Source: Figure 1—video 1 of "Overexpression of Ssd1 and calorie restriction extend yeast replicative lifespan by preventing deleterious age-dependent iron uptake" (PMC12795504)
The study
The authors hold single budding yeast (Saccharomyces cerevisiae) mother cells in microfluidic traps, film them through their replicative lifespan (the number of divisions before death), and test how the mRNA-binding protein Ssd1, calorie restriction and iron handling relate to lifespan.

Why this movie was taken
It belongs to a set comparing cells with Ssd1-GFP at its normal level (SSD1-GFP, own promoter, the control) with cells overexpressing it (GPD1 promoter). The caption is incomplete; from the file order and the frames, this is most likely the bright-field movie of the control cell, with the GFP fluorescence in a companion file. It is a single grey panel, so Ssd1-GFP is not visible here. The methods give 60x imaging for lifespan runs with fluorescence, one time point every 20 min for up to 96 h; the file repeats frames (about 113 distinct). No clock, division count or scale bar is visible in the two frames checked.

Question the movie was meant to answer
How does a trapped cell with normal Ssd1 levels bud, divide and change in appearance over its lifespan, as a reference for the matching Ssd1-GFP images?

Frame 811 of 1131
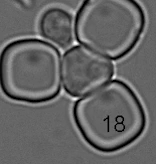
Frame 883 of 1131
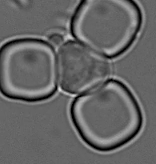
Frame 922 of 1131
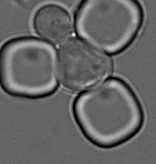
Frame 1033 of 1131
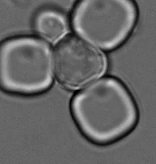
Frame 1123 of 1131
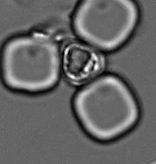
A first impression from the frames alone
The mother collapses abruptly while unbudded, with ragged material at her latest bud outlet. Seen: about an hour after her 22nd daughter left, with no bud visible, the mother is still turgid and fills the trap (frame 1090). By frame 1123 she has lost a large part of her outline area, her contents are condensed into a dark core with refractile bodies, and ragged bright material lies at the outlet that released her last nine daughters. According to the notes, the change takes one 20 min step and the companion Ssd1-GFP file shows cell signal falling to about 40% with a bright streak at that outlet. Inference: the wall or membrane may have failed suddenly in a long G1, perhaps at the scar-rich site where wall is repeatedly opened and repaired. This matters for Ssd1, which controls mRNAs for wall proteins. Gradual loss of viability before collapse, or debris caught at the outlet, remain possible.

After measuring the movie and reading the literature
Old yeast mother collapses within twenty minutes
About an hour after releasing her 22nd daughter, one old yeast mother that still looked full shrank and lost most of her fluorescent protein signal between two images taken 20 minutes apart, while fluorescent material appeared in the gap beside her; this looks like death by bursting, which is already described for old yeast.

The tests that would prove a rupture and its site (leakage dye, scar stain, minute-scale imaging) cannot be run on these files, and the one available test of location came out against the bud-scar idea.

What is seen, in one control cell: daughter 22 is washed away between frames 1051 and 1063. For three more time points the mother fills the trap with no visible bud. At frame 1093 she is shrunken, with a dark core and refractile bodies, and ragged material lies in the upstream gap. At 20 min per point, this is one step, about an hour after the last daughter.

In the companion file her Ssd1-GFP signal rises from 87k to 97k over four points, then drops to 35k. In the same step a bright streak appears in the gap. Several measurements limit the reading. The streak holds only about 22% of the lost signal and does not disperse. Corpse fluorescence climbs back to 63k within an hour. The GFP outline is not smaller at the first collapsed point and ends 38% smaller; the immediate shrinkage is judged from bright field. Pillar sharpness hardly changes across the step, so a focus jump is excluded.

Bursting, with loss of turgor and expulsion of some contents, is the best explanation. Yeast whose membrane is breached by light shows the same sudden shrinkage and expulsion. That the streak came from this mother is inferred from timing and position; the cause is untested.

Of three cells filmed to their end, two collapse abruptly with ragged material: this one and the overexpressor in video 3. The third, video 4, fades over about four steps without a streak. In video 3 most material lies in the lower-left gap, while the last four daughters left at upper left. So material lies mainly at the latest outlet in one of two cells, and a cell held by three pillars can leak only through three gaps. Three cells say nothing about Ssd1 dose.

The passages and figures viewed in the source paper count divisions and stop at the last one; figures on foci, iron and survival were not all opened. The phenomenon is in print: PMC5883977 reports old mothers bursting, sometimes almost immediately after the last division, and a lifespan-chip protocol scores death by sudden flattening. Membrane damage limits lifespan and bud scars expose phosphatidylserine, which makes scar failure conceivable, not shown.

Verdict: the observation is real, bursting is likely for this cell, the scar site is unsupported, and the form of death is already known.

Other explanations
1) Passing cell or debris lodging at the outlet in the same step (~0.1). For: another fluorescent smear sits in this trap, the streak does not disperse, and it holds only ~22% of the loss. Against: exact coincidence, contact with the mother, similar ending in video 3.
2) Death well before the collapse (~0.1). For: slow fading in video 4; no viability dye. Against: GFP rising and outline full at the last point before.
3) Light- or trap-induced rupture (possible contributing cause, ~0.1, not exclusive of bursting). For: repeated fluorescence imaging, squeezing by pillars; photo-oxidation gives this appearance under strong two-photon light. No dark or free-cell control, so untested.
4) Contents leave by whichever gap is open, unrelated to the latest scar (~0.7 as the account of location). For: video 3. Against: the main cell's streak is at the recent outlet.
5) Focus or splice artefact (<0.02): pillars and background continue unchanged.

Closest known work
Nearest: PMC5883977 (opened): old mothers stop dividing and stay alive, or die by bursting and lysis at a second size threshold; almost 90% of BMA64 diploids and many haploids burst, in the diploids almost immediately after the last division. Same: burst death soon after the last division. Differs: agar plates, size and ploidy focus. What is left here is only a 20-min time-lapse with GFP in one cell, not a new phenomenon.
PMC11657196 (opened): lifespan-chip protocol scores death by a 'remarkable phenotypic alteration', cells becoming flattened; no leak measured.
PMC9444243 (opened): uses a bright-field 'dead' class in trapped mothers; no leak site in the passages read.
PMC6230929 (opened): sudden volume decrease with expulsion on membrane breach, in light-damaged, not aged, yeast.
PMC10950784 (opened): membrane damage limits lifespan; phosphatidylserine is exposed at bud scars; no rupture there shown.
PMC3493551, PMC5425278 (opened): nothing on burst death in the passages read. PMC8552689, PMC3897418 (abstract openings only): Ssd1 and wall stability.

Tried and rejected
Focus change or splice as cause. Gradual GFP leakage before collapse (signal rises to the last point). Video 4 as GFP companion of video 3: bud outlets and timing do not match. GFP outline at 1097 as a shrinkage measure: spans 2125-2995 px across thresholds and shows no clear fall. Post-mortem GFP rise as a new effect: contraction, autofluorescence or focus could explain it; no untagged control. Link to Ssd1 level: dropped, one control and two overexpressing cells.

